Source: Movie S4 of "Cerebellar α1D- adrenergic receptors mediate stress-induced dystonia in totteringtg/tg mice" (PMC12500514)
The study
The authors use tottering tg/tg mice, a model of episodic ataxia type 2 with a loss-of-function mutation in the P/Q-type calcium channel gene Cacna1a. Stress can trigger attacks of dystonia in these mice. The authors test what adrenergic receptors in the cerebellum do in this.

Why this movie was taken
It is an example in vivo calcium recording of an awake homozygous tottering mouse given BMY-7378, an α1D-adrenergic receptor antagonist, by i.p. injection (5 mg/kg in the methods) 30 min before recording, then put through a cage change stress test. A companion movie shows a saline-injected mouse. Purkinje cells in the vermis express the calcium sensor GCaMP8m (brighter when calcium rises), imaged through an implanted prism lens with a head-mounted miniscope. A title card is overlaid at the start. Left, in grey: miniscope calcium view; right: behaviour camera, filmed at the same time. Imaging was at 30 Hz, in 1 min videos at 5 min intervals for up to 40 min; which of these are shown, playback speed and scale are not given.

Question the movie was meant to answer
After this drug and the stress test, what do the Purkinje cell calcium signals look like, and how does the mouse move and hold itself?

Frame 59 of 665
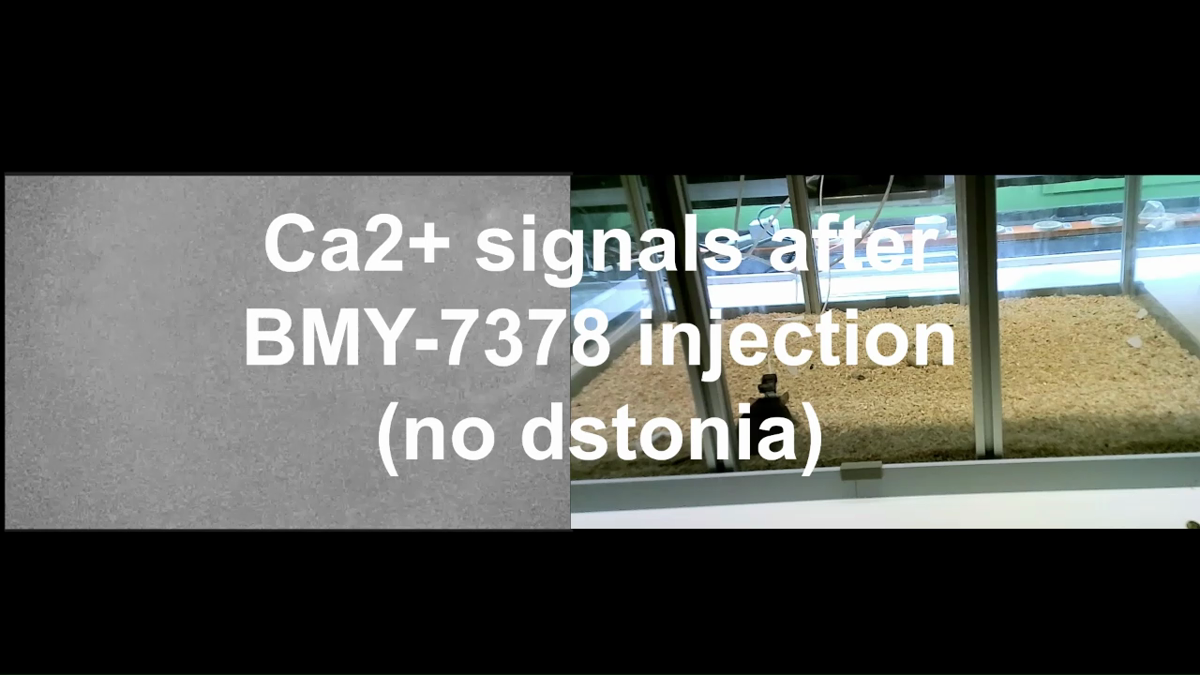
Purkinje cells are the only output of the cerebellar cortex. They fire steadily and inhibit the cerebellar nuclei, which shapes posture and movement. Parallel fibres drive small local calcium rises in their dendrites, and each climbing fibre input drives a large one, much of it normally through P/Q-type channels. In tottering mice these channels work poorly, and earlier work links attacks to erratic Purkinje firing and to slow waves of raised activity across the cerebellar cortex. Stress releases noradrenaline, including from locus coeruleus fibres that reach the cerebellum. The experiment asks whether blocking α1D receptors with BMY-7378 keeps this signal from tipping Purkinje cells into an attack. The drug also acts on 5-HT1A receptors, so one animal cannot settle the mechanism.

At this moment the vermal Purkinje cells show no obvious synchronous calcium rise: the GCaMP8m field is almost even, with no bright bands or patches. A still frame cannot exclude brief or weak transients, and the even grey may partly reflect background subtraction. The mouse sits near the cage wall with its miniscope held up above the body, so no gross collapse is evident, but the title hides part of it and its limbs cannot be judged. "No dystonia" is the authors' label, still to be checked against its movement.

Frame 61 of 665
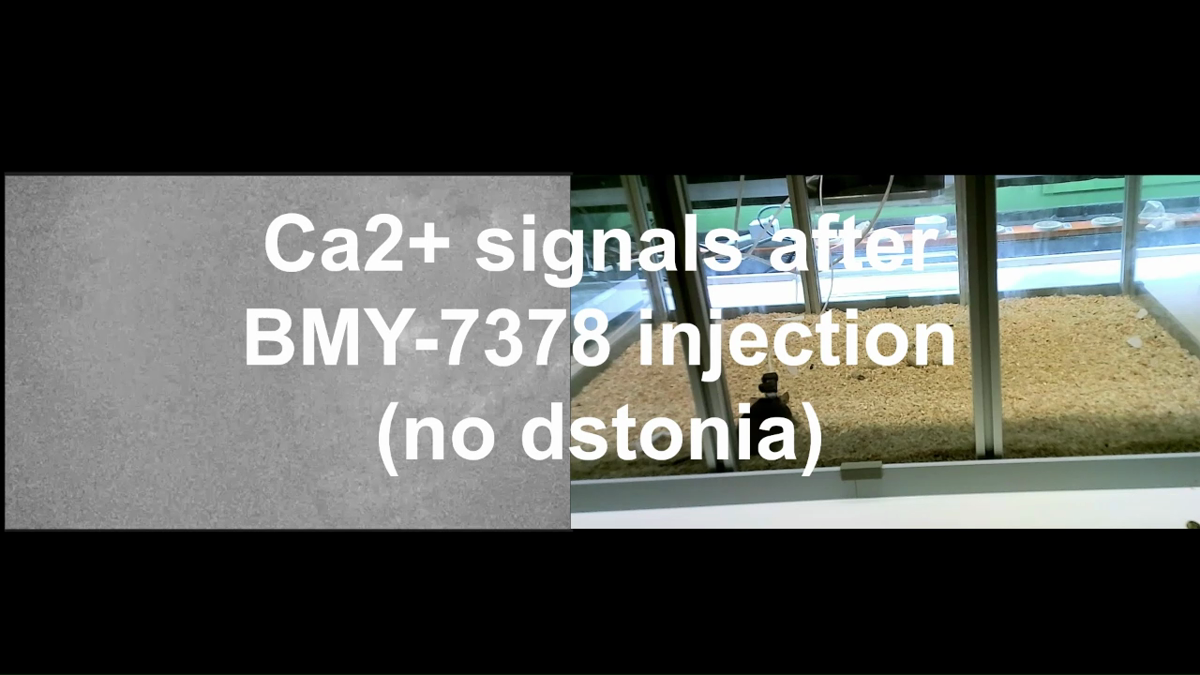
A group of Purkinje cells in part of the vermal field probably shows a modest calcium rise: within two frames GCaMP8m lifts slightly across the visible part of the responsive region and more in soft patches, while the opposite side does not change. Such a quick onset, shared by neighbouring cells, would fit near-synchronous climbing fibre input, with calcium entering the dendrites through the remaining P/Q-type current and other calcium channels. Parallel fibre input could also contribute, and the patches are too blurred to assign to single dendrites. The rise exceeds the noise seen on the opposite side, but the title hides part of the region and a small shift of the brain under the lens could mimic some of it.

It suggests that the drug has not silenced these cells. It does not resemble a strong wave spreading across the cortex, though two frames cannot rule out a slow one. The mouse stays by the wall with its miniscope still raised, and shows no visible jerk or collapse accompanying the signal.

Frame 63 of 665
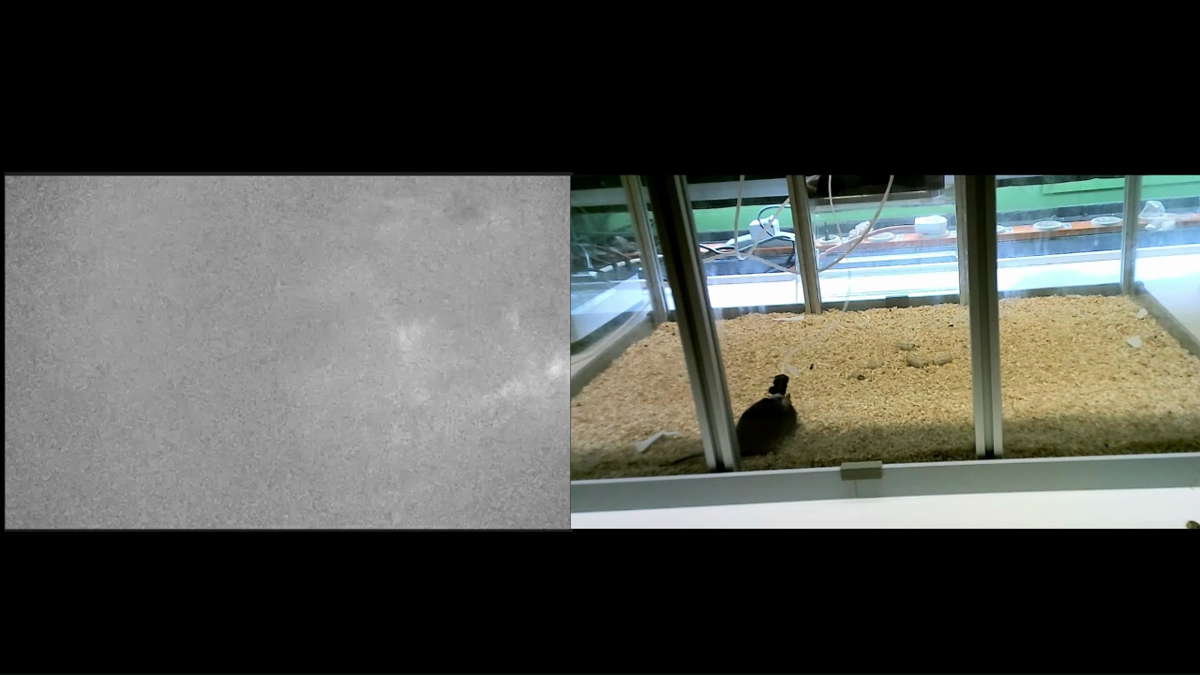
A small group of Purkinje cells in one part of the vermal field now shows a clear local calcium rise. GCaMP8m brightens in a few discrete patches, at least one in tissue that was even two frames ago, while most of the field stays flat. This strengthens the earlier tentative reading that the cells remain active after BMY-7378. The fast onset in a few nearby spots fits climbing fibre input reaching a few cells or a microzone together, since neighbouring olivary neurons are electrically coupled and often fire in step. Strong local parallel fibre input could do the same, and scattered light blurs the dendrites too much to decide. The event has not recruited the whole field as a broad wave would, though its later spread is still open.

With the title gone, the mouse is seen sitting compactly, trunk rounded, head up under the miniscope and tail along the bedding. No twisting or overextended limb is evident, but its paws are hidden, and quiet sitting alone cannot exclude mild dystonia.

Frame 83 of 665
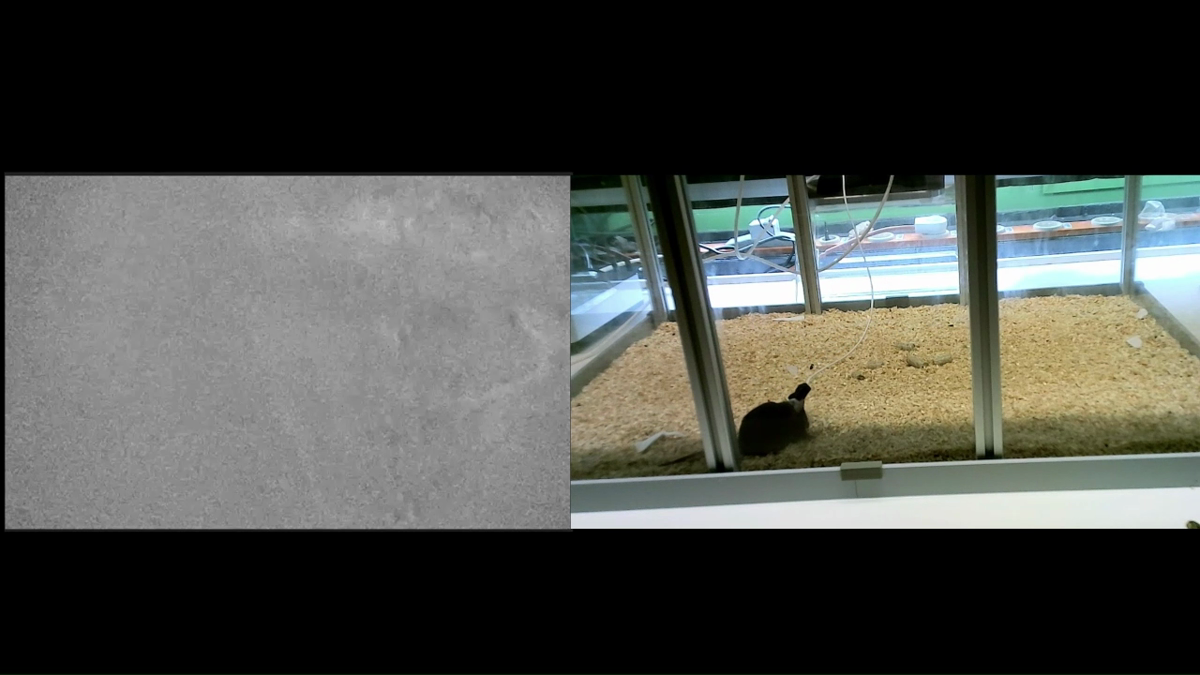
The active Purkinje cells return toward baseline, after activity shifts between groups instead of building into a broad wave. The GCaMP8m patches seen earlier fade, the cells along the upper margin of the responsive region then brighten twice, the second time more strongly and for only a few frames, and by now faint traces remain. Such short transients that repeat in one strip would fit climbing fibre volleys reaching one microzone more than once, with pumps and buffers clearing the calcium after each one. Parallel fibre bursts remain possible.

One correction: the narrow streak in the active region keeps its place and shape as it dims, with darker edges beside it, so part of the earlier "clear" signal may be a vessel or tissue fold. Fine texture sharpens briefly early in this interval, which also points to some tissue shift under the lens.

The mouse tips its head and miniscope forward and away from the wall, its trunk still compact. This small head movement could evoke vermal activity or shift the brain. No twisting or limb extension is evident, although its paws remain hidden.

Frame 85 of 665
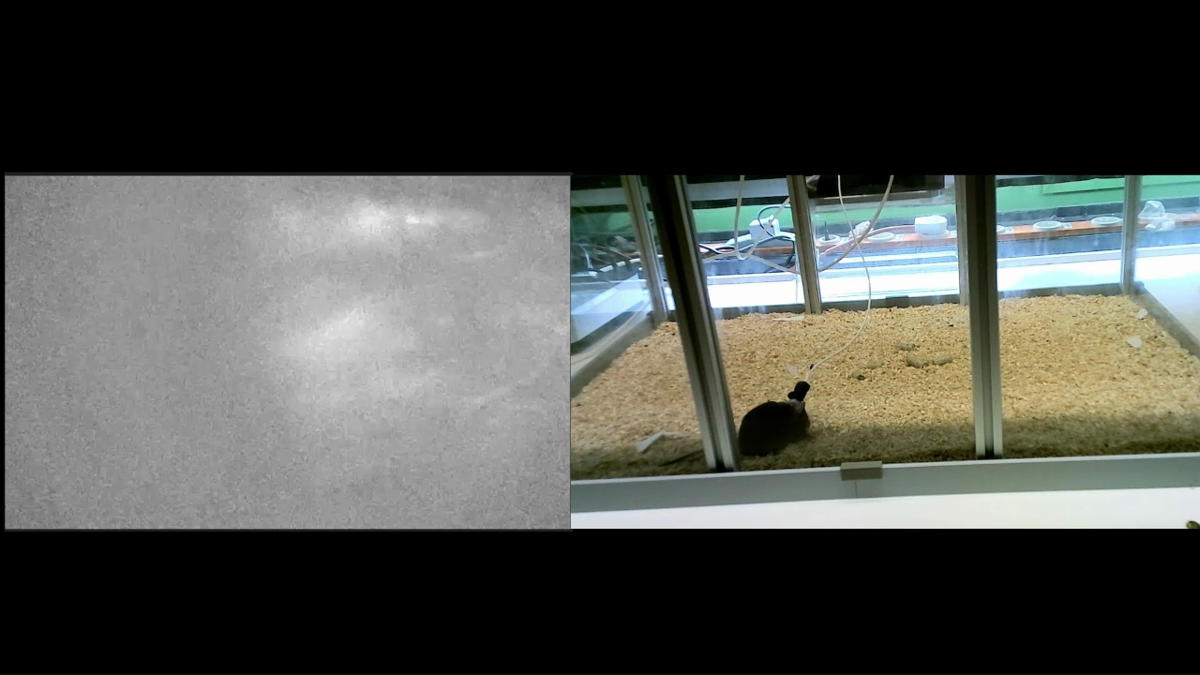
Several groups of Purkinje cells now fire together, giving the strongest and widest calcium rise so far. From an almost even field, GCaMP8m brightens within two frames in at least two separate regions, with a diffuse glow between and below them, while the opposite side of the field changes little. Such a near-simultaneous onset in separate patches, with no front travelling between them, fits a synchronous olivary volley reaching several microzones through climbing fibres better than a slow spreading wave. The glow is probably a mix of many dendrites and scattered light.

The previous note's picture of small groups active in turn is too narrow, since these cells can also be recruited together. A brain shift explains this poorly, because the new patches are broad, lie away from the fixed streak, and appear while the head is still.

The mouse keeps its compact posture with no visible jerk or twisting, so this brief synchrony is not accompanied by an obvious dystonic movement.

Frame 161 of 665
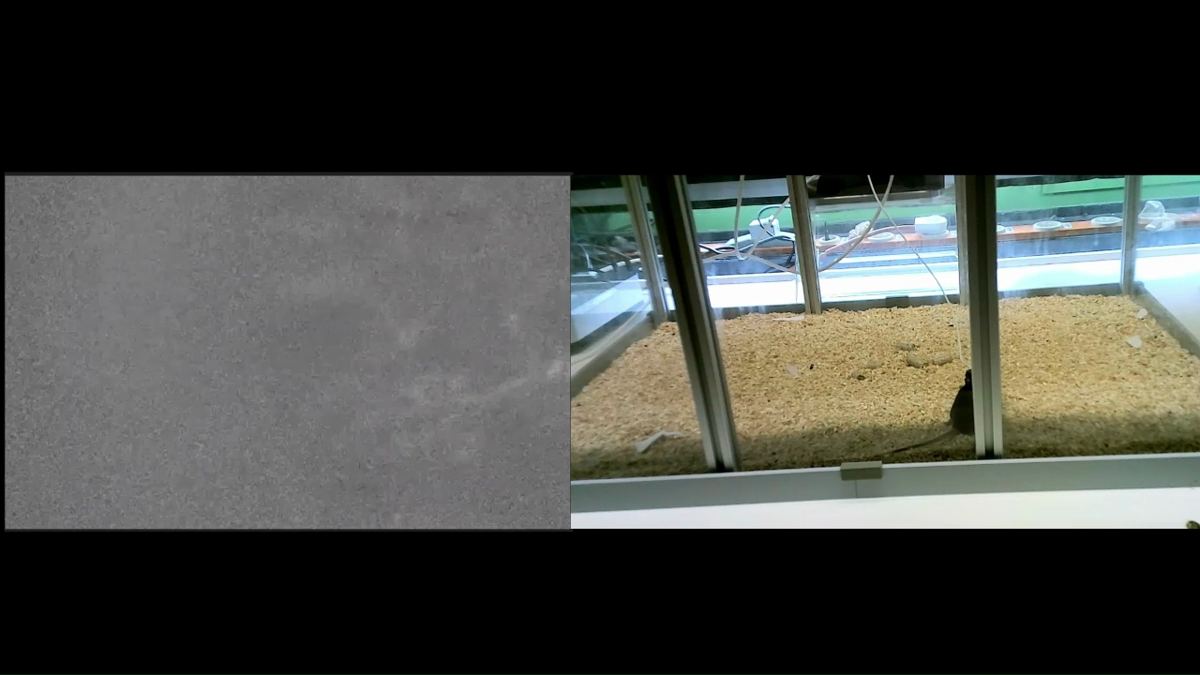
The mouse leaves its resting place and walks along the cage while its Purkinje cells first let the shared calcium rise fade and then fire again in bursts. The central group holds its GCaMP8m glow for more than ten frames before fading, so this event outlasts a single brief flash; repeated volleys or slow clearance could both prolong it. Calcium is lowest as the walk gets under way. The upper-margin cells then brighten strongly, and over about six frames the activity moves to the centre of the region; later the upper margin fires at least twice more, the last time briefly just before the mouse settles. That ordered shift leaves room for spread, although two microzones driven in turn would look the same.

Mice running on a treadmill show more co-active Purkinje dendrites through climbing fibres (PMC3411825), so walking could favour the later bursts, but not the initial low. One curved band stays in nearly the same place, so a vessel or fold is at least as likely there as active dendrites.

The trunk lengthens, the head leads and the tail trails as the mouse crosses to the next upright, where it turns away and is partly hidden. In tottering attacks described elsewhere, stiffly extended limbs and twisting disrupt walking, so this progress argues against a severe attack, though mild ataxia cannot be judged.

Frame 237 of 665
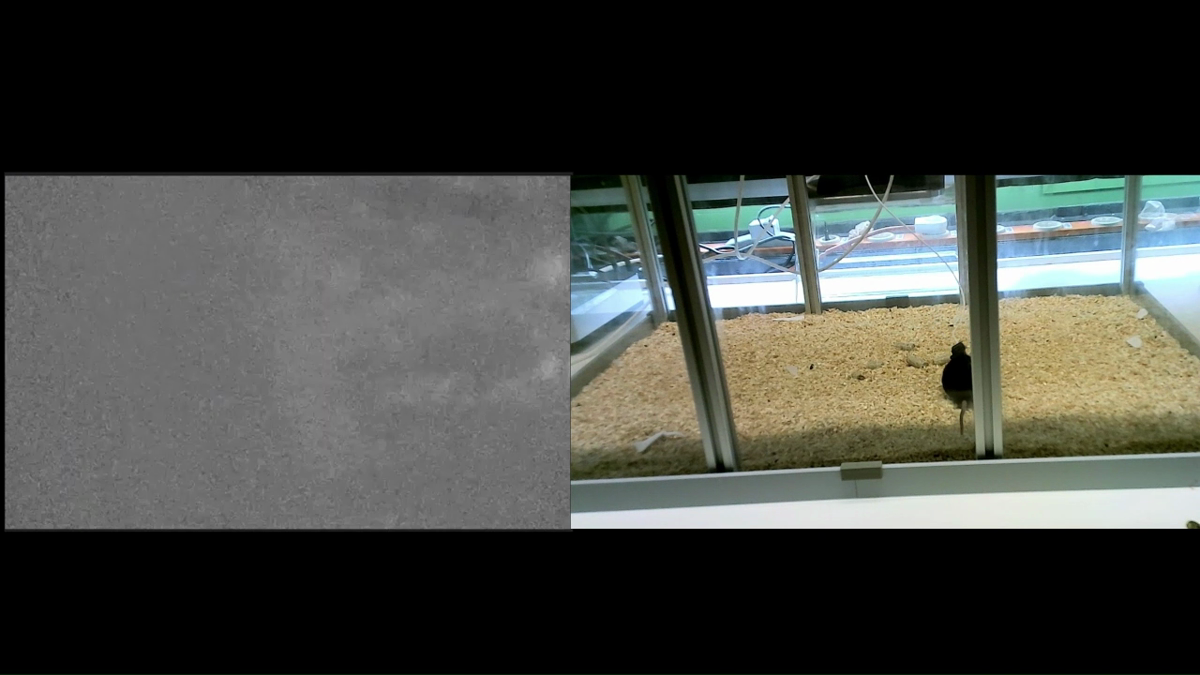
The Purkinje cells stay quiet apart from small local events while the mouse rests at the post, then enter a run of repeated shared rises as it turns. At first GCaMP8m shows only compact patches in the centre and along the upper margin, with the rest even or slightly dark. A run of broader rises follows, each fading before the next some eight to ten frames later: first the upper margin and much of the region, then central patches, then the centre with the outer edge. No group holds a sustained rise. Separate olivary volleys with different mixtures of microzones would give this, with parallel fibre input added. The curved band stays in place through most of this, which still favours a vessel or fold.

One correction: the opposite side has changed little throughout, so it may lack in-focus, labelled cells, and its evenness is weak evidence against a wide wave.

The mouse turns from the near wall and moves a short way into the open bedding, head up, trunk rounded, tail trailing. The run begins about when this movement does, which may reflect movement-related input, though one coincidence is weak evidence. The controlled turn shows no obvious twisting or collapse, but the post and body hide its limbs, so mild dystonia remains possible.

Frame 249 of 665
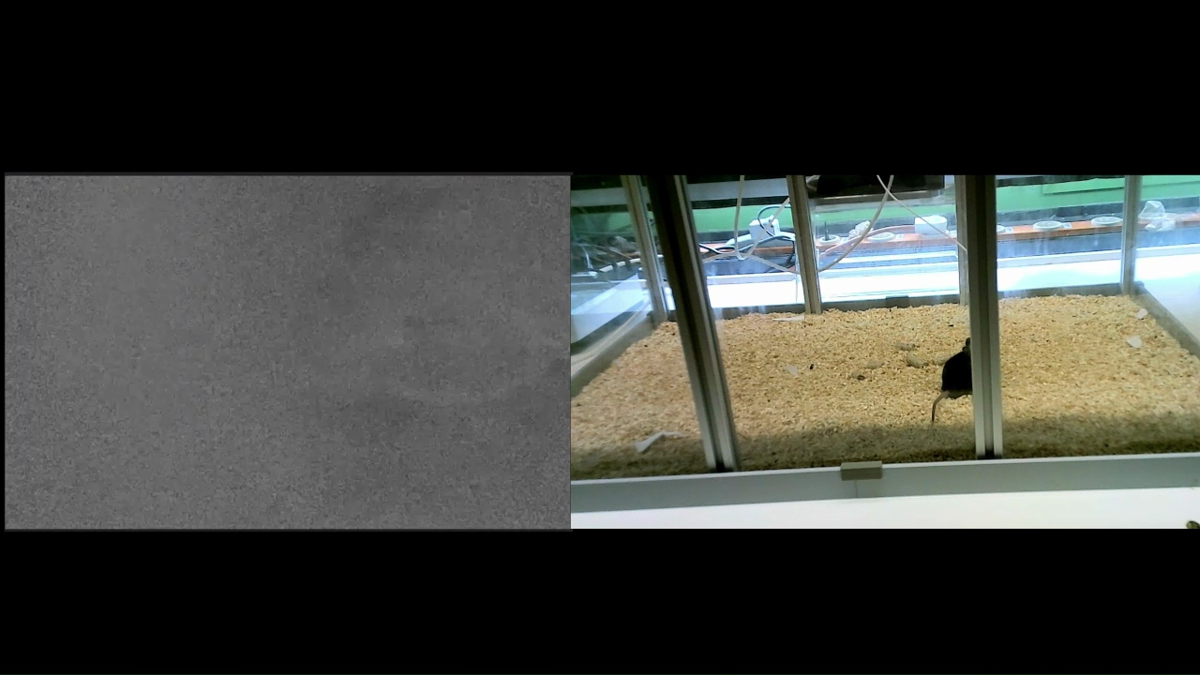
The Purkinje cells keep switching between brief shared activity and near-baseline calcium, and one group appears to fire repeatedly. As the outer-edge GCaMP8m signal fades over several frames, an elongated oblique strip brightens in the middle of the responsive region. It dims as fainter patches come and go elsewhere, then much the same strip brightens again with a separate patch, and the final view is almost flat. This return suggests a set of neighbouring dendrites sharing climbing fibre input, probably a microzone driven by repeated olivary volleys, although parallel fibre bursts or a brain shift could contribute. Attack-related waves in tottering mice are described as slow and sustained, and this looks briefer, but unknown playback speed prevents a firm comparison. The curved band persists when the patches vanish, again favouring a vessel or fold.

The mouse pivots at the post, its head passing behind it while its rump and tail swing out. The trunk stays compact without visible twisting, but the hidden head and forelimbs leave mild dystonia untested.

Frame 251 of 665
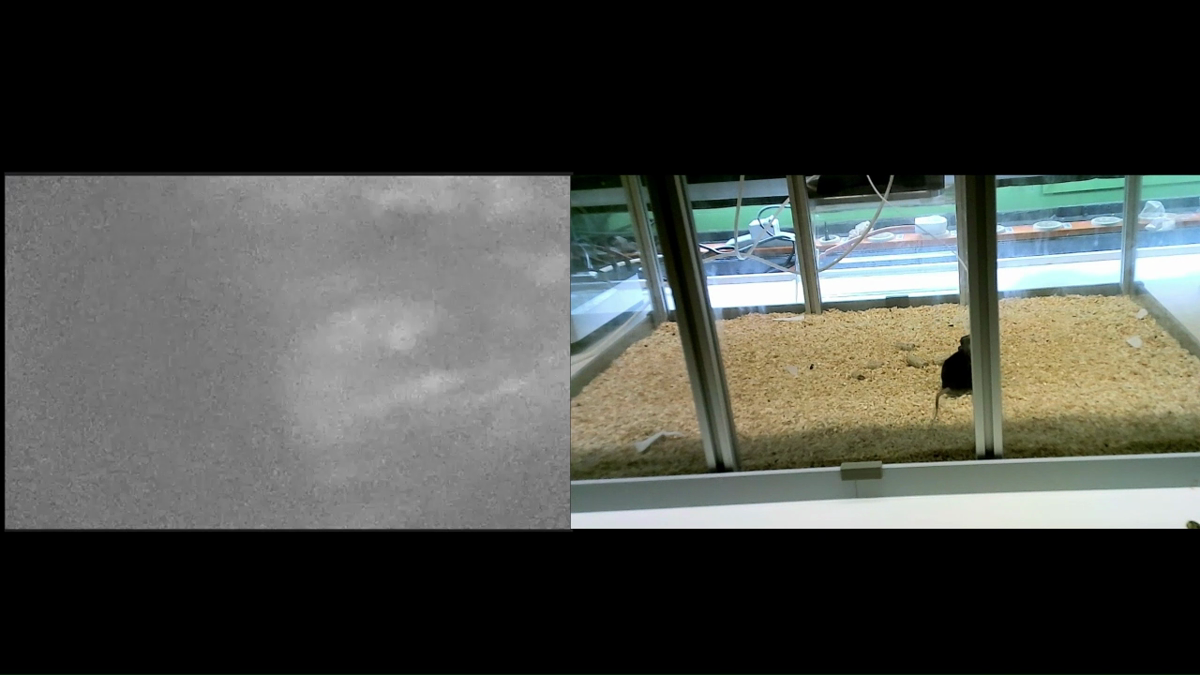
Purkinje cells across most of the responsive part of the vermis now fire together, taking the tissue from near baseline to one of its widest calcium rises within two frames. GCaMP8m brightens at once in a rounded central group, an oblique strip beside it and patches at the outer edges, with a diffuse glow between them. This again fits a synchronous olivary volley reaching several microzones through climbing fibres, and no travelling front is resolved. A shared burst of mossy and parallel fibre input could add to it. The opposite side lifts only slightly and evenly, probably from scattered light or a whole-image brightness change.

The strip lies close to the curved band and brightens with the other groups while the mouse hardly moves, so the vessel-or-fold reading may be too exclusive: active dendrites probably contribute there.

The mouse stays compact beside the post, shifting only its head and tail slightly. This strong synchrony therefore comes without an obvious jerk or twist, although its limbs remain hidden.

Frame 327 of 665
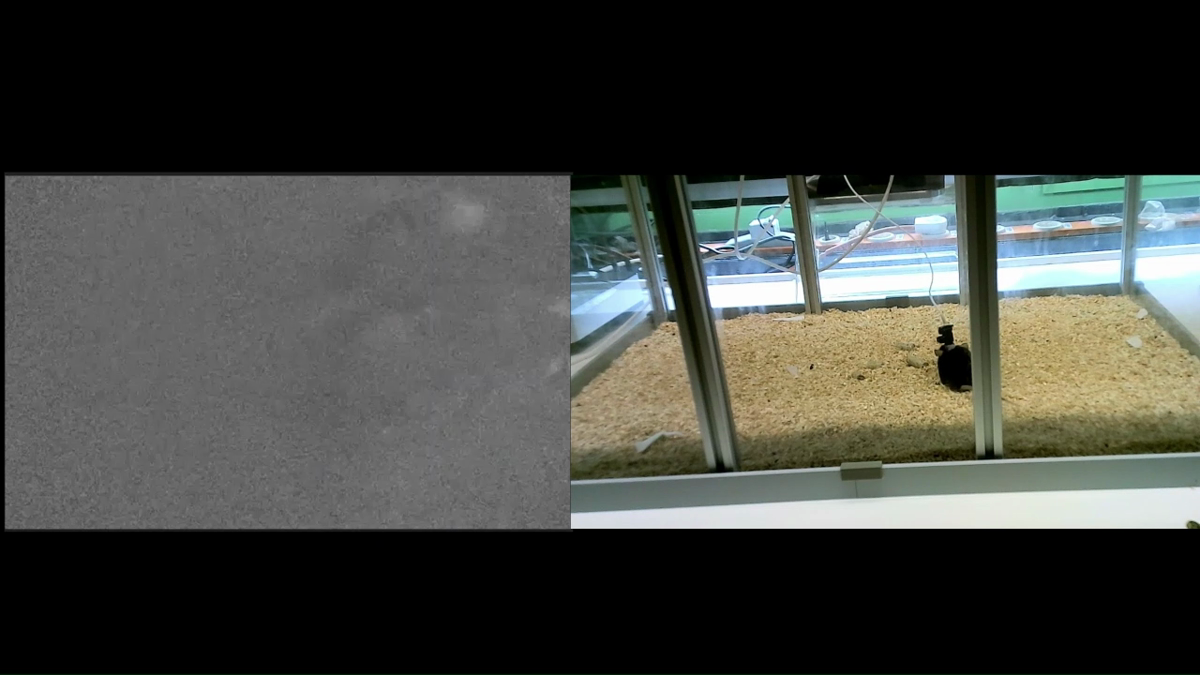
The Purkinje cells let their shared calcium rise fade, fall into a long low phase, and then a strip of cells along the upper margin fires in one of the strongest events so far. The central GCaMP8m group fades over about eight frames, a second, weaker broad rise follows, and activity then shrinks to outer patches, faint streaks and compact marginal spots that appear and return. The centre stays darker than its surroundings through most of this lull. Less spiking after the volleys could lower calcium there, but background subtraction, blood flow or a focus shift could too.

The upper margin then brightens, dips and brightens much more, with weaker light at the outer edge and little in the centre, and fades again within a few frames. Such a large but confined rise fits a strong volley, or several in quick succession, reaching one group of microzones through climbing fibres; a local parallel fibre burst is also possible. Olivary input had therefore not simply weakened, and strong events need not recruit the whole responsive region.

The mouse stays by the post, turning its head away and back, then raising it, with its trunk compact. The marginal burst comes while its head is raised and almost still, with no jerk or twist. These reversible movements look more like orienting than fixed dystonic twisting, but its limbs remain unseen.

